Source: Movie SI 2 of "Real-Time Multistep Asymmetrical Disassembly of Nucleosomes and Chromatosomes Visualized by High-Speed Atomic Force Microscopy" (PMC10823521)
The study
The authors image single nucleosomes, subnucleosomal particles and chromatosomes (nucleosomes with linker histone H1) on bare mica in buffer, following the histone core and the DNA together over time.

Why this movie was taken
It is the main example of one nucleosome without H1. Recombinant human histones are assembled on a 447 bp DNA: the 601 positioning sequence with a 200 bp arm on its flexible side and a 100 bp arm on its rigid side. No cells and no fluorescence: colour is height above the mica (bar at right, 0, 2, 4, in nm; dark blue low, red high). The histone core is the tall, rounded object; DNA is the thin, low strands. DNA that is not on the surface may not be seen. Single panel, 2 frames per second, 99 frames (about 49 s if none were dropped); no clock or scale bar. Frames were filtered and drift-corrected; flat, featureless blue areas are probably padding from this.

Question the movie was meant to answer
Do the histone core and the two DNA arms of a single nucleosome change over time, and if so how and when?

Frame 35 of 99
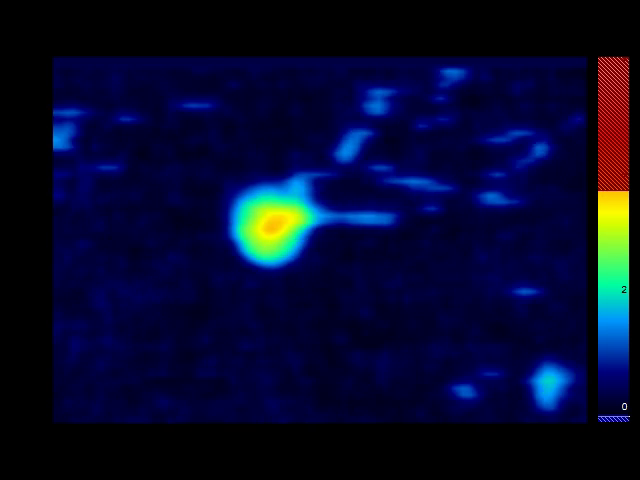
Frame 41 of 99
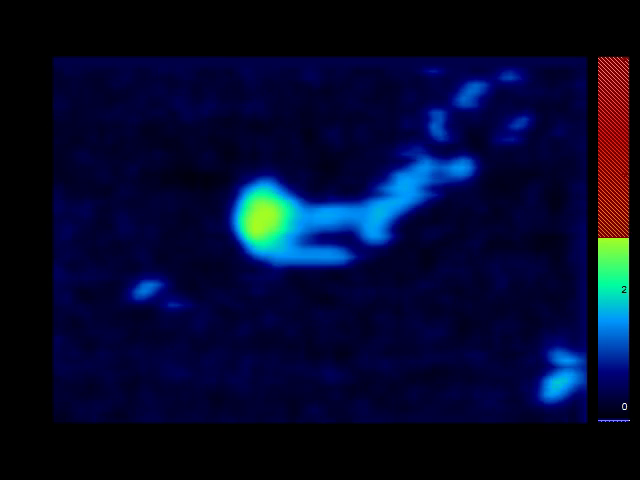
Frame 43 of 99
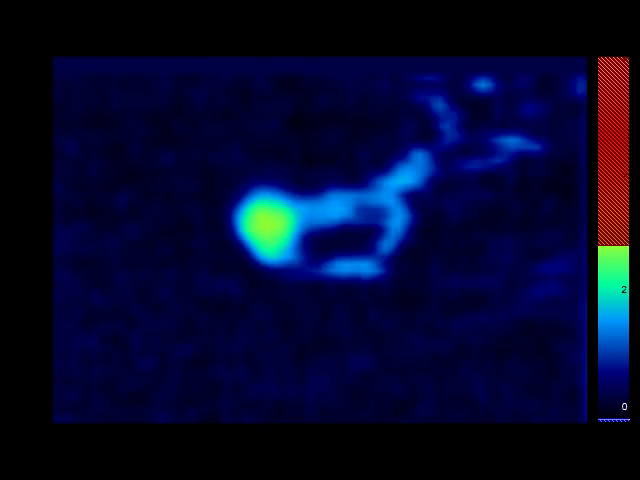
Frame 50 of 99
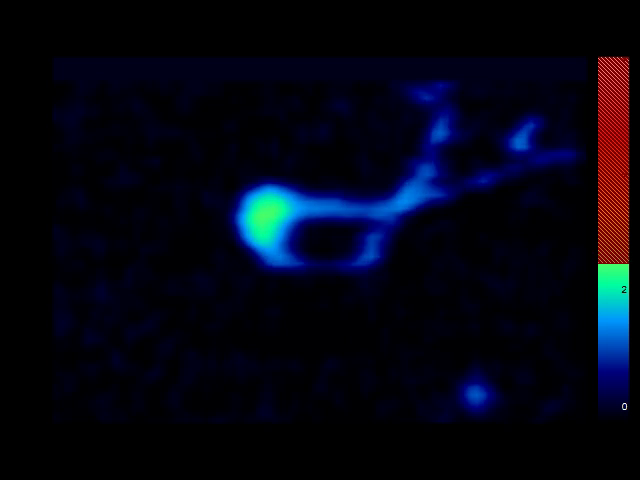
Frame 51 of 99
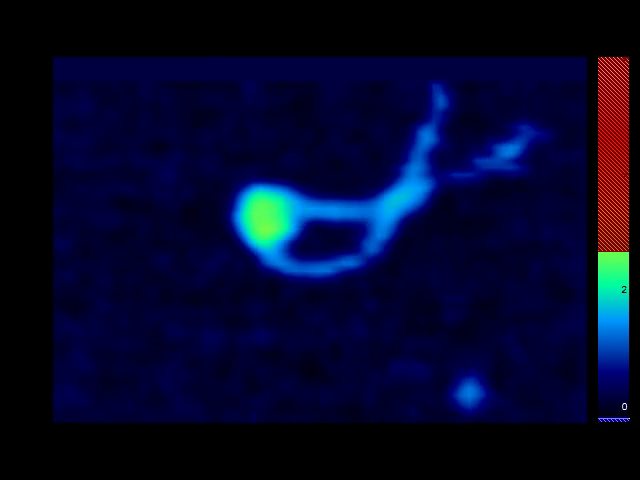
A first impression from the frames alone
The tails reach their new layout about 3 s before the second core drop, and an enclosed loop then appears between them and the core. Seen: by frames 35-37 the arms have left their first layout. One strand runs up and the other runs outward, in about the places the two tails occupy after frame 41. At frames 41-43 the core falls to about 2.9 nm and narrows. A loop closed by an arm contact then appears between the core and those tails. Inference: with the tails roughly in place, the extra DNA path near the core is best explained by DNA coming off the histones. A left-handed wrap peeled onto a surface can leave one loop with one crossing, so the loop may be the flattened remnant of the superhelical turn, trapped by mica. On this reading arm rearrangement comes first, then wrap release and crossing appear together. The notes describe the loop but not this order or origin.

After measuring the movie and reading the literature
DNA arms move before histones leave, loop forms
In one filmed nucleosome the DNA arms changed direction about 3 s before the second fall in histone-core height, and a DNA loop appeared with that fall; the source paper already plots the early arm movement and shows the loop, which looks too long to be only DNA unwound from the histones.

Tests that failed or could not be run come first. The claim needs tails already in place before the drop: that came out against it. It needs crossing handedness over many molecules, and proof that the tails do not slide: neither can be had from this movie. All that follows on order rests on one event in one molecule, with one weak repeat.

A nucleosome on mica loses histones in steps. Core height is about 3.5 nm through frame 40, 2.82 nm at frame 41, then 2.6 nm. A strand pointing up is seen by eye in frames 35-40, 3.0 s ahead. Its measured signal is on average 20 times the earlier level, but only frames 35 and 38 exceed the strongest earlier frame. The lower side of the loop arrives at frame 41 and stays for over 40 frames; brief strands had visited that place before.

Outside 22 nm, the DNA map of frames 35-40 resembles the final one no better than earlier periods (0.52 against 0.57-0.58); the match leaps from 0.46 to 0.91 at the drop. So the arms move early, but the layout is set with the drop.

Path from core centre to common outer anchors grows from about 97-101 to 116 nm, consistent with release of DNA. The authors' own arm lengths gain only 4 nm, so sliding tails may contribute.

The loop's free contour is 55 nm, about 160 bp, longer than the whole 147 bp wrap. If a tetramer still holds about 70 bp, about half or more of the loop is linker (inference). A flattened turn cannot supply it alone. The crossing may still descend from the left-handed wrap; the node does not show which strand is on top.

Elsewhere, a loop beside the core is seen in 3 of 4 independent movies, including a tetrasome made without H2A-H2B, though early there the arms are merged with no clear hole. Movie SI 3 forms a two-strand bridge instead, and the first drop in this movie made no loop. In SI 4 the arms come together (frame 18) before height falls (25-27), but the paper's volume step there follows within about a frame.

The paper plots the early long-arm angle and the later volume step inside one band called simultaneous, early angles in 3 of 5 molecules, and the crossing. Scattering had found DNA opening seconds before histone loss, with crossed ends. What is left is a loop length in one molecule. Cause and mechanism are untested.

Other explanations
(1) First reader: loop is the flattened superhelical turn. Against: 55 nm free contour exceeds the whole 147 bp wrap (50 nm) while histones remain. As the sole source of length about 10%. As the origin of a crossing (topology only) about 40%: the authors draw it so, but it is untested.
(2) Tails slide inward to supply the loop. For: total arms 126 nm (hexasome) to 130 nm (tetrasome) in Table SI 1; the middle of the upper arm moves at frame 41. Against: anchored path gain is larger, though noisy. Contributes: about 50%. Not separable, since DNA carries no marks.
(3) The arm swing causes dimer release. Only 1 event; the short arm swings up to 90 deg often without a drop, and theta2 has a smaller peak at 9.5 s without one. About 20%.
(4) The tip catalyses the steps: not excluded, the authors allow it. About 25%.
(5) Display or drift artefact: under 3%; colours are fixed in height and the loop lasts over 40 frames.

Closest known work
PMC10823521 (opened, source): same molecule, angle and volume traces, loop images, cartoon crossing. PMC4117781 (opened in passages): time-resolved SAXS of 601 particles; DNA opens first, more than 5 s pass before histones detach, and models with about half the DNA released keep crossed ends. Same order and crossed ends; differs in salt, ensemble averaging and lack of linker arms. PMC6219519 (not opened, abstract): FRET shows asymmetric opening of the dimer-tetramer interface as a step. PMC4623960 (not opened, abstract): tetrasomes flip between left- and right-handed wrapping, which weakens the proposed handedness test. Left as new: only the length estimate of one loop and the explicit lead time in one molecule.

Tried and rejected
Far-field map correlation as proof that tails were in place: came out against. Crossing order from node height: undecidable. Hole area as loop clock: broken by unseen DNA. Frame 35 trace follows a wrong strand; some right anchors sit on background. SI 4 heights used the main movie's bar, so are approximate, and dipped to 3.24 nm at frame 5 before recovering. Not possible: crossing handedness across molecules, raw-data contours, fiducial marks on the DNA.

